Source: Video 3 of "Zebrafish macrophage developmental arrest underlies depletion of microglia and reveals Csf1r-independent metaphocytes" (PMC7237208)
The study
The authors compare cells expressing the macrophage reporter mpeg1:GFP in control zebrafish and in zebrafish lacking both copies of the Csf1 receptor gene, csf1ra and csf1rb (called csf1rDM), using live imaging, lineage tracing and RNA sequencing at several ages.

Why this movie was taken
It belongs to the part on the skin of older larval fish, where the shape and behaviour of mpeg1:GFP cells are compared between genotypes. Two panels are side by side: control on the left, csf1rDM on the right. Green is GFP driven by the mpeg1 promoter, imaged live by confocal microscopy in anaesthetised fish mounted in agarose. The exact age is not stated for this movie; neighbouring still images are from fish of about 20 to 22 days. The caption gives 3 h recordings; the printed clock runs from 0 to 160 min, which would be about 2 min per distinct frame (each appears to be repeated several times in the file). Scale bar 50 µm.

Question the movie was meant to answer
What shapes do the mpeg1:GFP cells in the skin have, how do they move and change over time, and do these features differ between control and csf1rDM fish?

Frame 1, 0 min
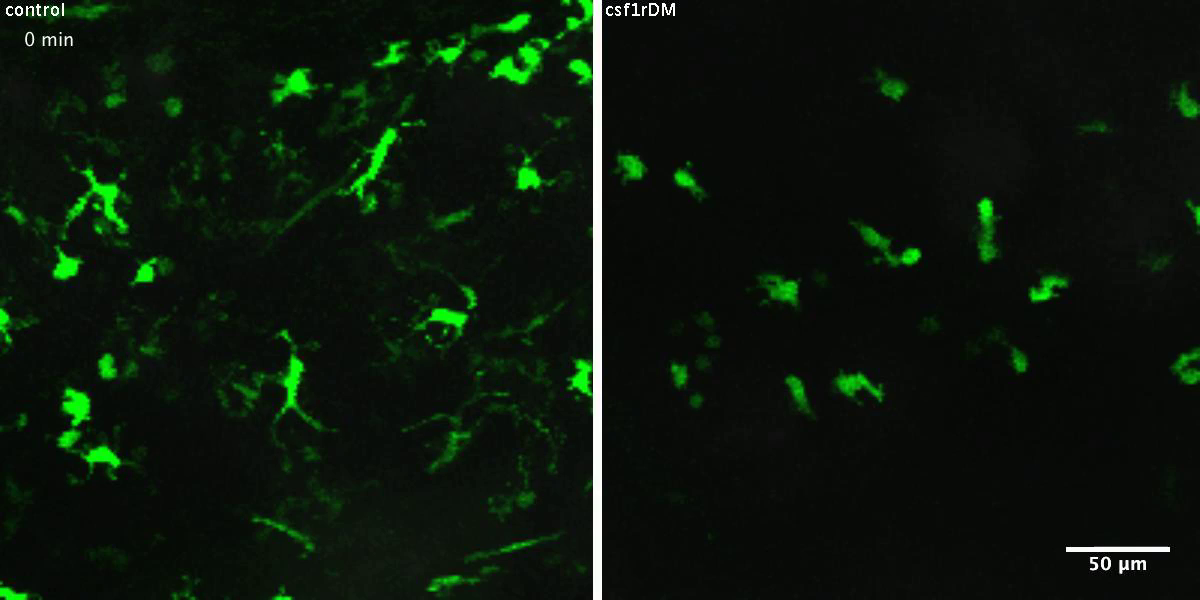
The skin of a young fish carries resident macrophages that sample their surroundings with extending and retracting processes, engulf debris and respond to damage. In vertebrates generally, many depend on the receptor Csf1r, whose ligands, Il34 and Csf1, support their survival, proliferation and migration into tissues. Zebrafish have two copies of the receptor gene, and csf1rDM fish lack both. The mpeg1 promoter drives GFP in macrophages but is not exclusive to them: other work describes mpeg1-positive metaphocytes, ectoderm-derived skin cells that resemble macrophages but are poorly phagocytic. The movie therefore asks which cells remain without Csf1r, and how they behave.

At the start, control skin holds a dense, mixed population. Some cells are stellate or elongated with branching arms, others are compact, and fainter thin processes run between them; the faint cells may express less GFP or lie outside the focal plane. One cell curves fine processes around an unlabelled space, perhaps enclosing a neighbour or debris, though a single frame cannot show uptake. The csf1rDM skin holds fewer cells, mostly rounded or short rods with blunt protrusions and almost no long branches. That fits loss of a Csf1r-dependent branched population, but the survivors could also be macrophages that fail to branch. Motility cannot yet be judged.

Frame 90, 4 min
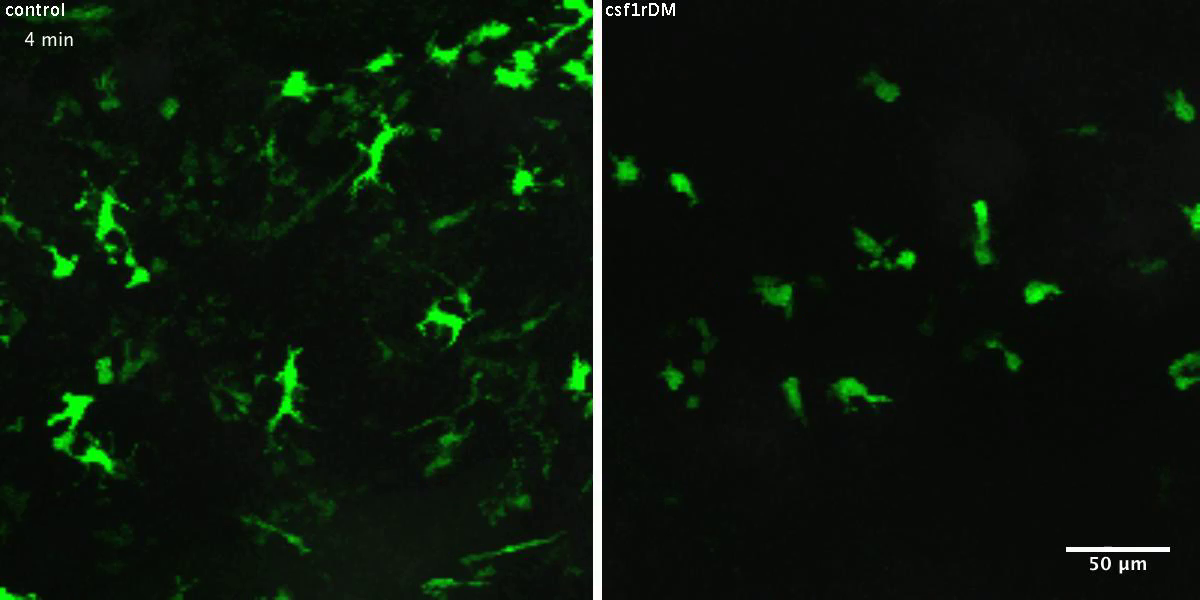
The control branched cells are remodelling their arms within minutes while their bodies stay nearly in place, as expected of resident cells probing the epidermis. The authors' outlines name two of these as Langerhans cells, the macrophage-lineage cells of the epidermis, and compact cells in both genotypes as metaphocytes. The central Langerhans cell has lost most of its long lower arms, roughly 20 µm each, and now bears shorter, spikier projections. Such speed suggests actin-driven retraction, although arm tips may also have left the focal plane. The second labelled Langerhans cell reshapes its hooked processes but still borders an open space, so uptake remains unproven.

The csf1rDM cells are not inert: one labelled metaphocyte draws into a compact body with a pointed protrusion, and a neighbour lower in the field extends a thin tail. Their small common shift looks like drift, so migration cannot be judged. The labels favour selective loss of Langerhans cells over failed branching, but shape alone does not establish lineage.

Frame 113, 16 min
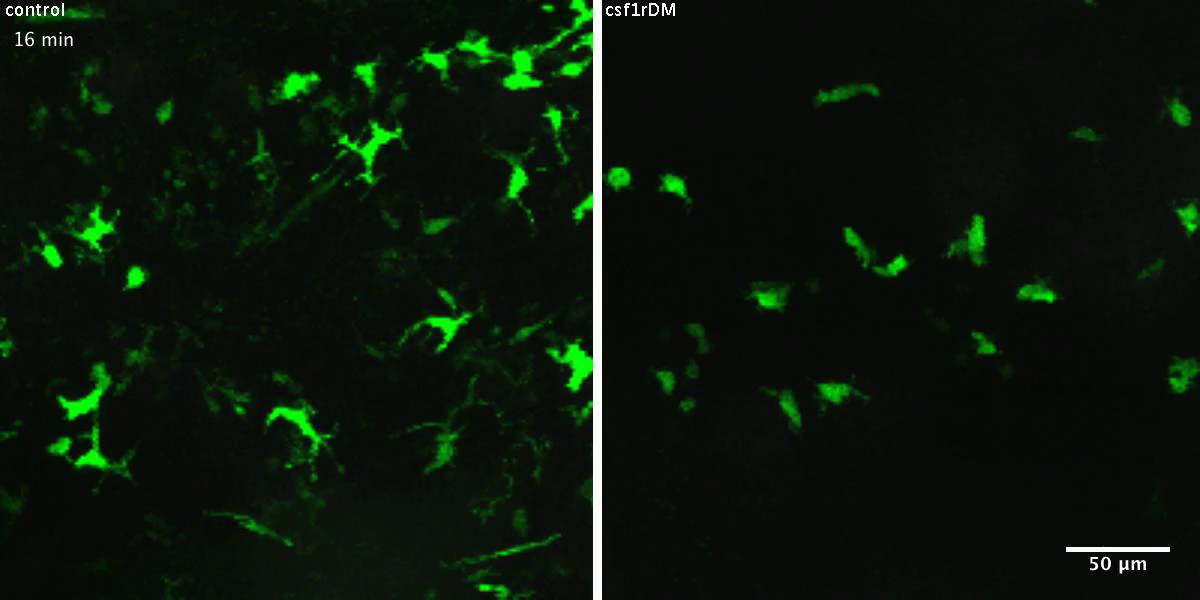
Control Langerhans cells are now repositioning as well as probing. The central cell, whose lower arms had shortened, grows a long fork again by 8 min. Its body then swings along one of these arms as the opposite pole shortens, leaving it roughly 15 µm away and arched by 16 min. The earlier picture of bodies nearly fixed therefore holds only for the first minutes. Probably actin-driven protrusion finds a path and actomyosin contraction pulls the body after it. Toward the left, another branched cell reaches fine processes to a compact neighbour, then withdraws into a spiky star while the neighbour rounds up. This contact is brief, with no visible engulfment.

In csf1rDM skin, the uppermost cell extends a narrow protrusion, then fills it to become a rod about 30 µm long, its centre shifted by some 15–20 µm while most neighbours hold position. So cells lacking Csf1r can elongate and probably crawl, but none builds a branched arbor, consistent with metaphocytes.

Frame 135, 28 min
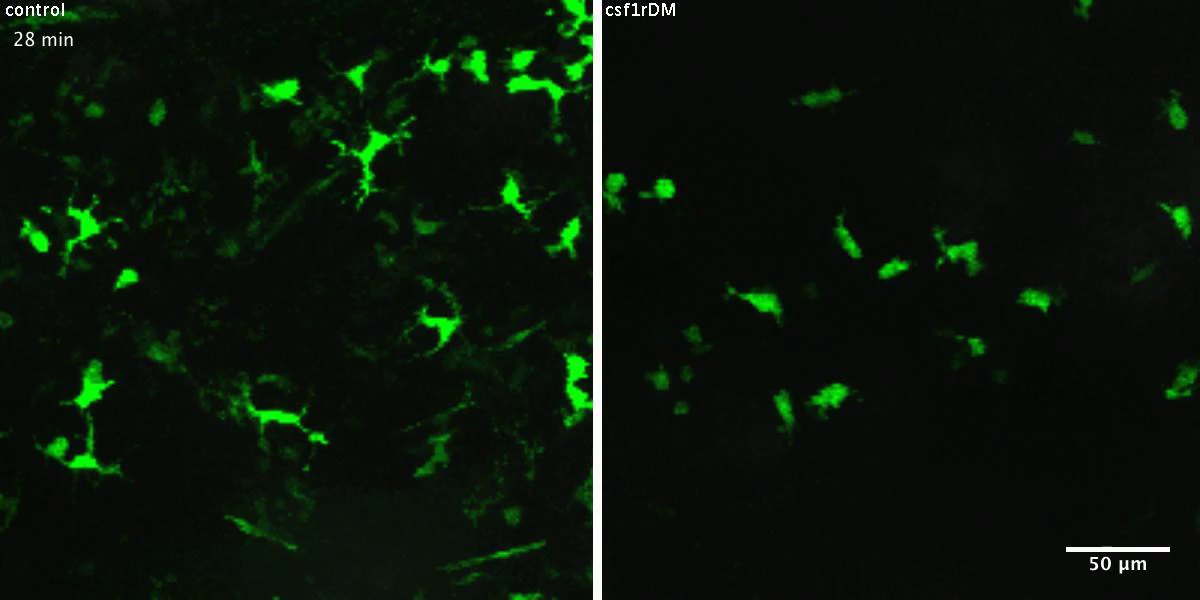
Control Langerhans cells redistribute a changing set of arms, so each appears to sample new epidermis with little body movement. The cell that had swung into an arch straightens, and by 28 min it lies flatter, with fine processes spraying from one end and a beaded tip at the other. The large star above holds its place while its lower arm lengthens by roughly 10 µm and sprouts side twigs. A third cell withdraws one arm and curls another upward, probably through local actin assembly and disassembly. In the lower pair, one cell loops around an open space by 20 min; by 28 min the loop has opened, with no visible uptake.

In csf1rDM skin, the uppermost rod thickens centrally, tapers at both ends and crawls a further 9 µm or so beyond the common drift, so migration does not need Csf1r. Another cell grows a pointed protrusion, and two neighbours that were almost touching separate. One cell forms short forks, so some branching survives without Csf1r, though no Langerhans-like arbor appears. Most other bodies move only with the tissue.

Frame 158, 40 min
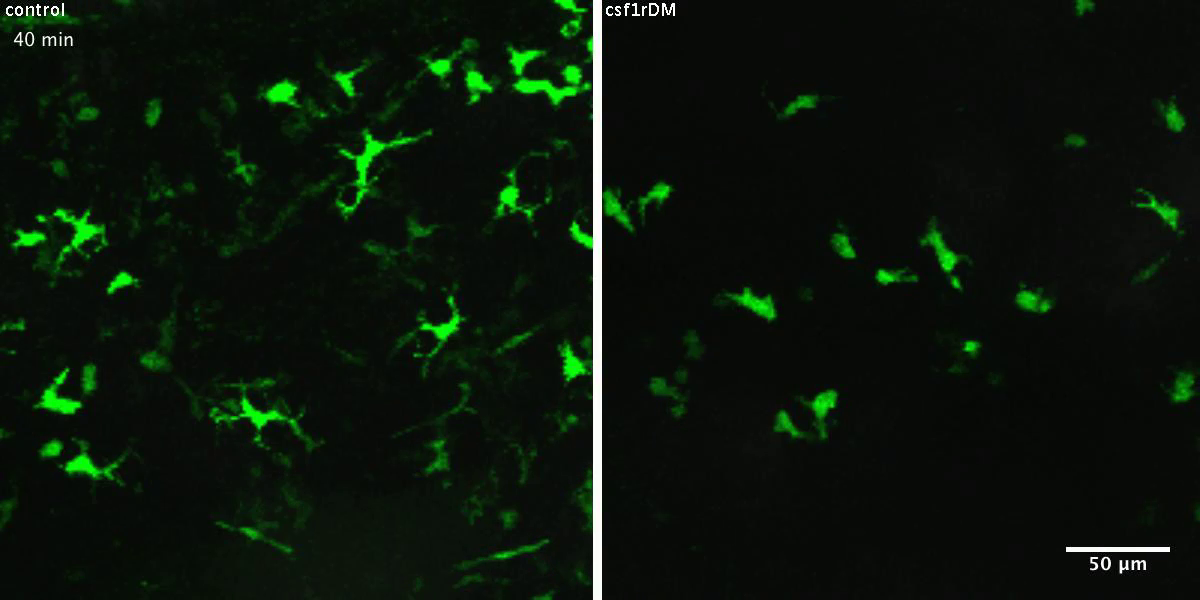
Control Langerhans cells keep switching between a stretched, two-ended shape and a many-armed one, which probably lets a nearly stationary cell sample new directions. The formerly flattened cell spreads along one axis at 32 min, then loses its beaded tip and becomes a multipolar star by 36 min. The large star trades several twigs for one long side arm, its lower arm ending in a small loop. Another cell, spindle-like at 36 min, casts a fine loop around an unlabelled space roughly 20 µm across by 40 min; this could be probing around a skin cell, with no uptake visible. At the left, the star touches a second compact neighbour, on the other side from the one it met earlier. Below it, a bright and a dim cell that had overlapped part again; they were separate at the start, so this is not division.

In csf1rDM skin, a forked cell becomes a rod about 35 µm long, while another near the edge sprouts several thin prongs. The uppermost cell crawls about 9 µm more, and the leftmost stretches and advances a similar distance. Cells without Csf1r are therefore plastic, can move and can branch briefly, so arbor size and persistence separate the genotypes better than branching itself.

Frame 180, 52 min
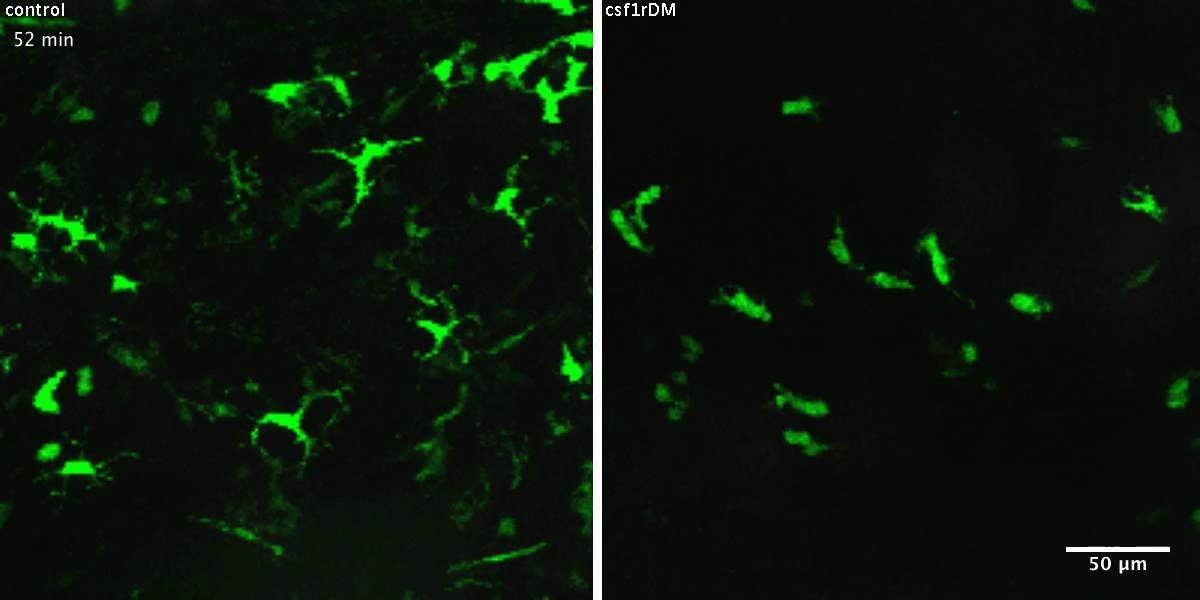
Control Langerhans cells repeatedly cast fine arms around small patches of epidermis and then let them go, which looks more like surveying the borders of skin cells than swallowing them. The roughly 20 µm loop seen at 40 min is gone by 44 min, leaving no labelled cargo, and its owner sprouts new arms in other directions. The second outlined Langerhans cell closes a smaller ring by 48 min and reopens it by 52 min, while a dim, elongated mpeg1:GFP cell appears beside it and brings its tip to the rim. The first outlined cell shifts its body about 15 µm and curves arms around a new space. The large star also loses its end loop and grows a side arm. Because loops turn over within one or two 4 min steps, local actin assembly and disassembly probably drive them. Two cells near the top now appear joined by an arched process, possibly a contact.

In csf1rDM skin, the lower pair briefly forms a ring at 44 min, then parts into two parallel rods. The uppermost cell pauses and shortens into a block, while the leftmost advances roughly 9 µm toward its neighbour. The pronged cell stays stubbily forked, but its arms remain short.

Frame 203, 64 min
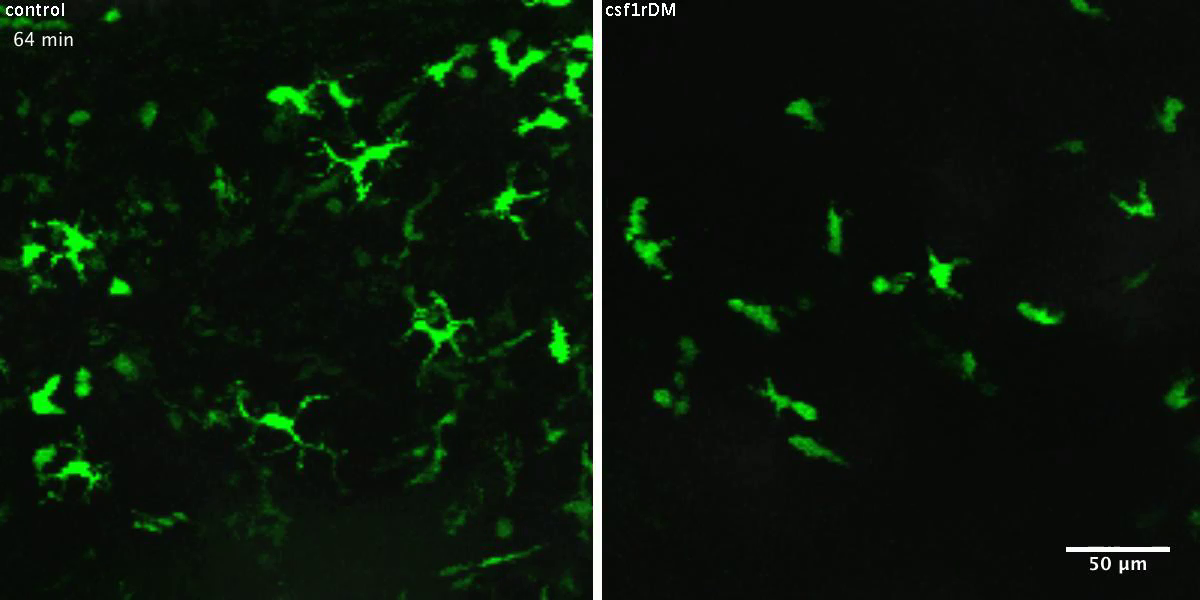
Control Langerhans cells keep trading one set of arms for another, and one now cups part of another mpeg1:GFP cell. From 56 to 64 min the ring of the second outlined Langerhans cell, about 10 µm across, fills with dim GFP that was absent at 40 min and appears continuous with the dim cell beside it. This is probably that neighbour's lobe held or overlapped by the arms; uptake is not shown. The first outlined cell releases the roughly 20 µm space it had curled around, leaving no labelled cargo, and stretches long thin arms in opposing directions. The large star shortens its lower arm by roughly 10 µm. Near the top, the arched contact is lost by 56 min. At the upper right, a compact, unbranched cell pulls out of a cluster and crawls free by 64 min.

A thin, unbranched cell near the lower edge, still until now, travels about 40 µm in 12 min, far faster than the branched cells, so a burst-moving population probably shares this skin.

In csf1rDM skin, one rod abruptly becomes a short-armed star between 60 and 64 min. The leftmost cell reaches its neighbour and presses along it. The pronged cell blunts at 56 min and then forks again. Arms stay short.

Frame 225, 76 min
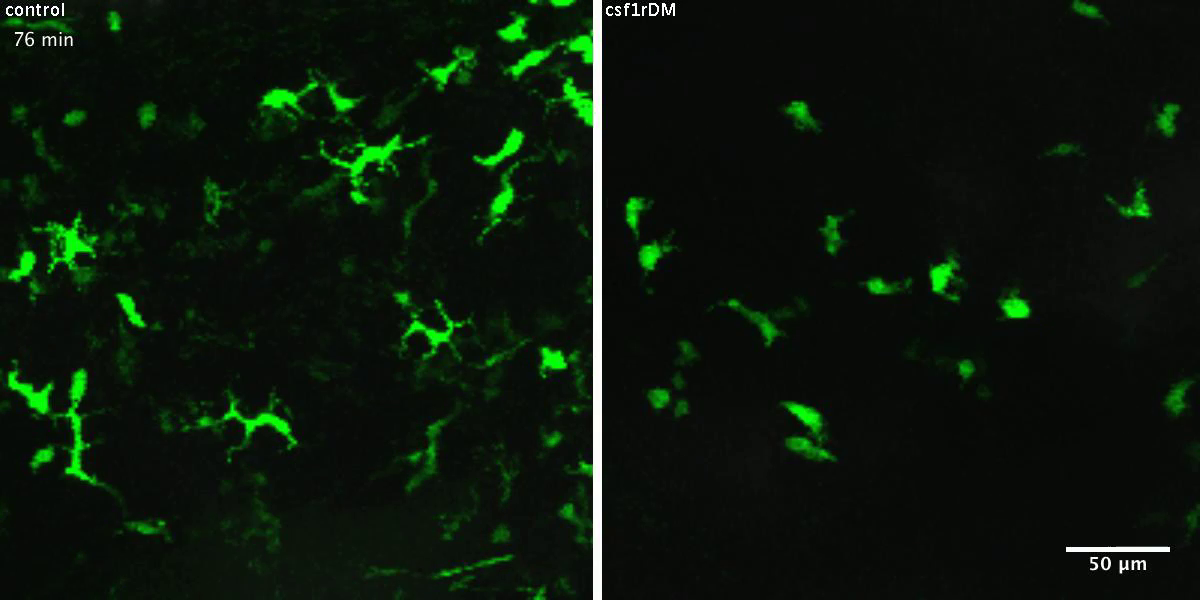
Control Langerhans cells keep swapping broad sampling for stretching along one axis. The ring of the second outlined cell opens by 68 min and the dim GFP inside fades, while a dim knob remains at the tip of one arm. The neighbour that had been cupped has therefore probably drawn back rather than been swallowed. The first outlined cell loses its long trailing arm within 4 min and thickens along a curved one. To its left, another star sends up a thin arm that thickens into a column, and by 76 min this touches a compact cell about 40 µm from where the star's body had been, with a side arm reaching a second. Material is moving along the arm, so this may be the start of relocation. Near the top, an arched process again bridges two cells, so that contact recurs.

The compact cell that left the upper right cluster advances about 20 µm in 12 min, passing close to a branched cell that narrows into a spindle. The metaphocyte outlined at the left, almost still for the first 68 min, elongates and crawls about 10 µm.

In csf1rDM skin, the short-armed star collapses into a block by 72 min and a nearby rod rounds up, while another rod grows a thin tail. No long, many-armed arbor forms.

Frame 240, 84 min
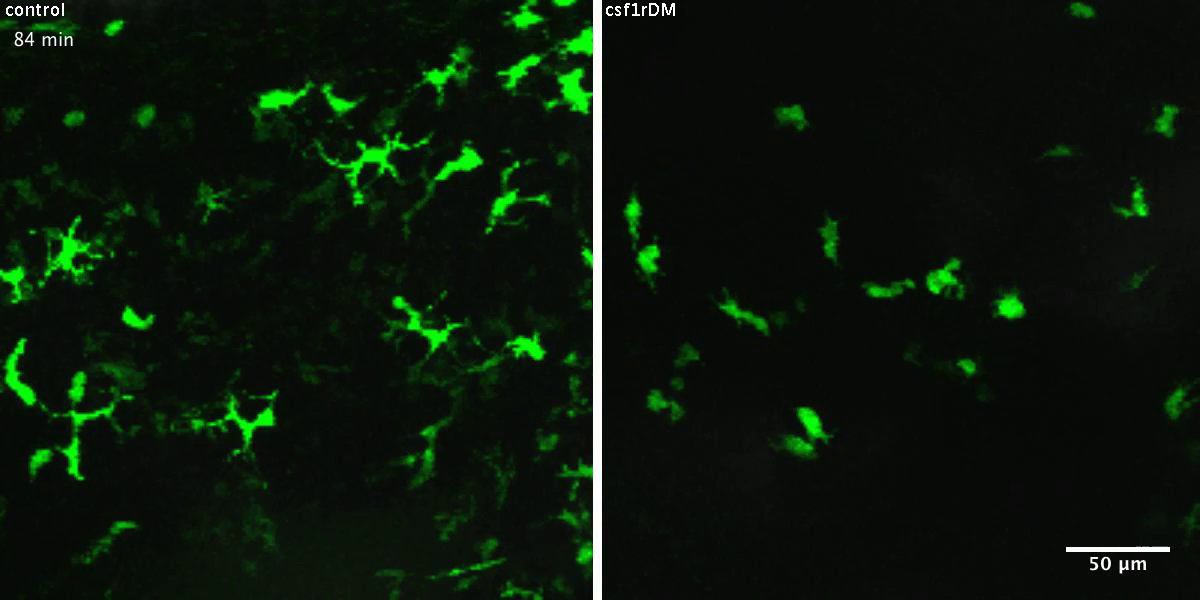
Control Langerhans cells convert between stretched and branched forms, which supports spindles and stars being states of one cell type. The spindle beside the passing unbranched cell sprouts several side twigs by 80 min. By 84 min it has lost much of its long upper process and thrown out a side arm of roughly 20 µm, so resources such as membrane and actin are probably shifted between arms. The column at the left keeps touching the compact cell above it, though the join narrows to a fine thread by 84 min. Meanwhile it thickens at its upper end and extends side arms there, so the cell appears to be shifting its bulk toward the contact. The arched bridge near the top parts by 84 min.

The unbranched cell shifts another 20 µm or so, shortening and broadening before it elongates again next to a faint, thin cell that was already there. This is amoeboid-like movement without an arbor, though its identity remains uncertain.

In csf1rDM skin, the tailed rod retracts its tail, another cell lengthens toward its neighbour, and the lower pair touches and separates. Bodies mostly stay put: shape changes persist, without long arbors or comparable travel.

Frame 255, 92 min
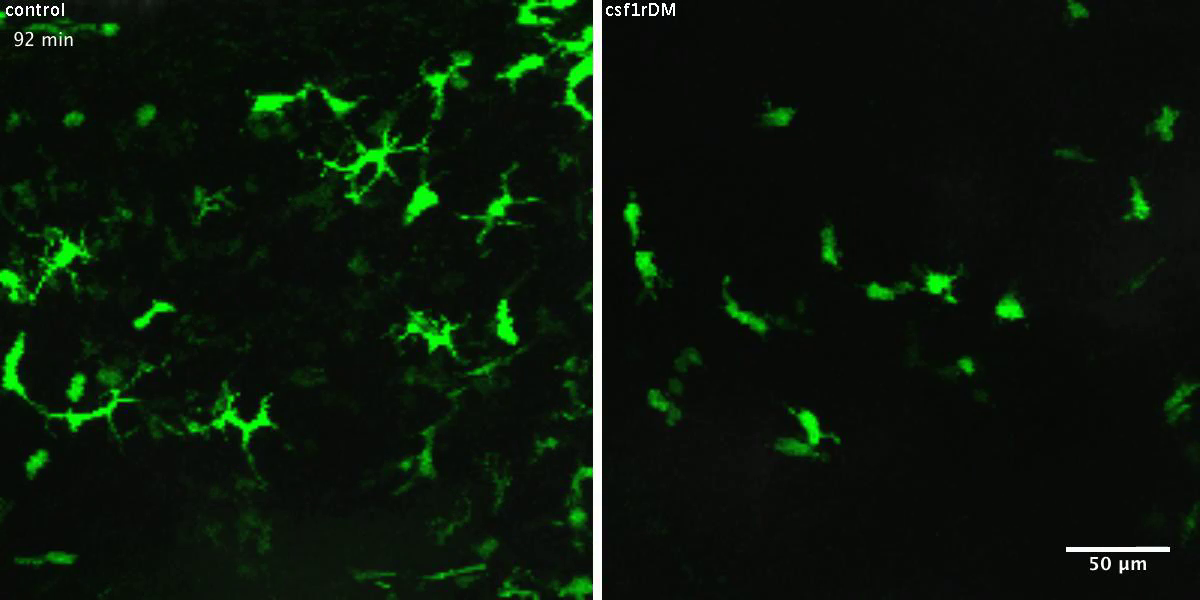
A control Langerhans cell completes a relocation: the lower-left star withdraws its downward arm, about 25 µm, and parts from the compact cell above by 92 min. Its body now lies roughly 30 µm from where it stood before the column formed. It seems to have moved by extending an arm, filling it and retracting the old end, so some Langerhans cells can travel without losing their branches. One of its long side arms reaches another compact cell.

The fast unbranched cell advances another 25 µm or so in 8 min, crossing the faint, thin cell beside its path. Part of that thin cell is still seen next to it and toward the large star, so the two overlap and it is not the mobile cell's own leading protrusion. The former spindle redistributes its arms into a four-armed cross while its body barely moves. The second outlined Langerhans cell draws into a spiky cluster over dim GFP, probably overlapping its dim neighbour again. The compact cell beside it becomes a rod and shifts roughly 15 µm. The thin cell near the lower edge moves about 30 µm in another burst, and the arched bridge near the top re-forms.

In csf1rDM skin, one rounded cell sprouts short spikes, a rod grows a thin process of about 15 µm, and one of the lower pair extends a small fork. The pronged cell blunts again. No long arbor appears.

